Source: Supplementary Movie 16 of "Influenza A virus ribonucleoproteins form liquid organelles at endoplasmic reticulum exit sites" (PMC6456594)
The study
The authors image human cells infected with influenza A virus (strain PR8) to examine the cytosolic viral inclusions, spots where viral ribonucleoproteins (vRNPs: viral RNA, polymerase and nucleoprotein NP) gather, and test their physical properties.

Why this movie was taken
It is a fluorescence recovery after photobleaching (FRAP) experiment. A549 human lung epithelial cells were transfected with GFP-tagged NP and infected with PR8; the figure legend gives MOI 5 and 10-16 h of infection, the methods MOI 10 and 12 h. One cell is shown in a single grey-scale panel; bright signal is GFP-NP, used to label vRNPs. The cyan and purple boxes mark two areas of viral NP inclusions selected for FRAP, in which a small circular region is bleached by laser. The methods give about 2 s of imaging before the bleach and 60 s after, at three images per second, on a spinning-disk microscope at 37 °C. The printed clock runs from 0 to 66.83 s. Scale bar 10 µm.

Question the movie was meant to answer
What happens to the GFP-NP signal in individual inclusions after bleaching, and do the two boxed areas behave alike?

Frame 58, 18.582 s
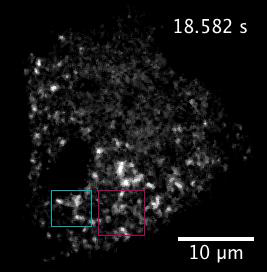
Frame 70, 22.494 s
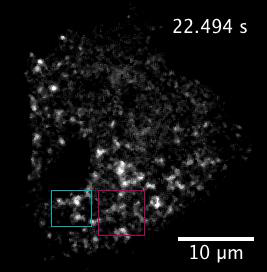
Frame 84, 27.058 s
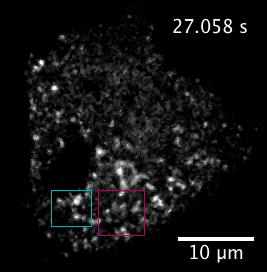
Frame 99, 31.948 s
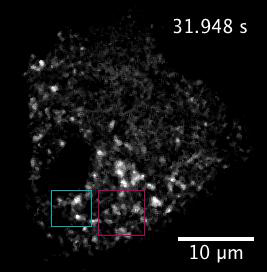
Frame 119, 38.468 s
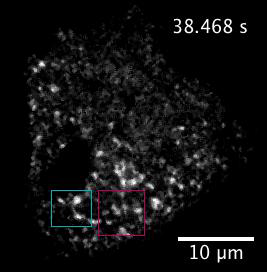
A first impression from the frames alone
GFP-NP repeatedly encloses a dim space about 2-3 µm across that keeps its site for most of the movie. Frames: two bright bodies, a side arm and a dim arch border the same dim interior in many frames (47, 84, 119, 147, 153, 180). The border opens, fills with grain and closes again, and its far side has faded by frame 206. Knowledge: vRNPs gather with Rab11-bearing membranes, and a free liquid body in contact should round up. Inference: vRNP material may line a vesicle, a swollen ER-related compartment or another scaffold, making this an inclusion shaped by a surface rather than a solid drop. One optical plane cannot exclude clustered inclusions or tilt through focus. Persistence of the site is moderately secure; a membrane is not.

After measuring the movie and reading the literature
Viral protein keeps a ring around dim core
In one flu-infected cell, bright viral nucleoprotein stays arranged as an uneven ring about 2.4 micrometres across around a dimmer core for about a minute while the bright patches on it shift, but this movie cannot show whether the core is a vesicle, the centrosome region or only a gap between neighbouring spots.

The tests that would decide this finding, a z-stack and organelle markers in the same cell, do not exist in the file, and none of four other movies clearly repeats the pattern. What follows is one loop in one cell.

Influenza vRNPs gather with Rab11-bearing membranes in cytosolic inclusions, which the source paper describes as liquid and undelimited. The first reader saw GFP-NP surrounding a dim space just above the purple FRAP box.

The pattern is there. The field does not drift, and averages show two bright bodies, a side arm and a faint arch around a dim centre throughout. The rim peaks at 132 grey levels 1.2 µm from the centre, against 42 inside, and all sectors exceed the interior by 1.3-fold in 23 of 23 blocks. Single frames are noisier: at least 10 of 12 sectors pass in 81%. The loop is already visible in frame 1, before the bleach. The arch weakens and brightens; full opening and closing was not confirmed.

Several measurements count against a special core. The interior is brighter than median cytosol, 42 against 26. Three faint-rimmed sites have higher contrast ratios, and at a lower threshold other gaps last as long. What sets this loop apart is its bright, near-complete rim: with the strict threshold it is found in 90% of sampled frames and the next site in 6%. None of 60 simulations with displaced puncta reached it, but the best came close, 1.88 against 1.95, and that null was static.

The rim's intensity pattern loses most of its correlation in 6-10 s and one body shifts along it, while the ring remains. That fits mobile material around something stable; slow neighbouring inclusions could look alike.

Movie 3 has only brief arcs. Movie 18 shows NP in and beside ER-free holes, some empty of both signals, but no lasting ring. Movies 7 and 20 show none clearly.

The paper's introduction places vRNPs around the microtubule organising centre, and PMC5680169 shows swollen ER and coated vesicles there. A pericentrosomal cluster or an organelle is therefore plausible, about even together with chance grouping. The cause is untested.

The loop is visible, unremarked, in the average image of Fig. 4a; Fig. 4e shows vRNPs around a vesicle about ten times smaller. I found no published live micron-scale NP ring, in title-and-abstract searches. I rate it a modest single case of known vRNP-membrane association.

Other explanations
(1) Chance grouping of separate slow inclusions in one plane, or at different heights, about 40%. For: uneven rim with two dominant bodies, equally lasting dim gaps elsewhere, best simulation 1.88 vs 1.95, no repeat in 4 movies. Against: all sectors bounded in 23 of 23 blocks; 0 of 60 simulations reach it. The null used static puncta and did not test loop lifetime. (2) Hollow liquid condensate with an internal dilute phase, about 5%. For: the paper calls the inclusions liquid. Against: rim bodies stay distinct over 67 s. (3) Artefact, about 5%. Drift, repeated frames and broad saturation are excluded; clipped display contrast makes absolute interior brightness uncertain; focus tilt is not testable. (4) Nearby bleaching: against, the loop is visible in frame 1, before the bleach at frame 6, and lies outside the bleached ovals.

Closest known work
Nearest: PMC5680169 (opened, keyword passages): vRNPs on modified, swollen ER and on coated vesicles abundant around the MTOC; same material and a plausible place; differs in being fixed-cell EM, with reported vesicle sizes around 200 nm. PMC6456594 (source; passages and figures): vRNPs around vesicles, membranes at the core of inclusions; smaller scale, fixed EM. What remains as new: only that in 1 live cell an NP ring of about 2.4 µm lasts 67 s. PMC10695400 (opened, keyword passages): ATG9A surrounding inclusions near the ER. PMC12286409 (opened, keyword passages): ER remodelling, no ring found. PMC10154025 (opened, no keyword match). Abstract openings only: PMC3120830, PMC6946661 (vRNP/Rab11 live imaging); PMC9965763, PMC9354246 (condensates wetting model vesicles). Searches cover titles and abstracts only.

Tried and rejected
First block averages were aimed inside the purple box, the wrong place, then redone. Darkest-pixel tracking of the hole stuck at the window edge, so the fixed position rests on fixed-centre measures. A first cross-movie detector returned nothing; the rewrite ran but is not specific near nuclear edges. Clock and scale-bar text gave false scores and were discounted. Needed but not run, call limit reached: the hypotonic-shock control Movie 10, a detector run on the red channel of Movies 18/20, a null with moving puncta, and further supplement pages. Not possible from this file: z-stack or markers.

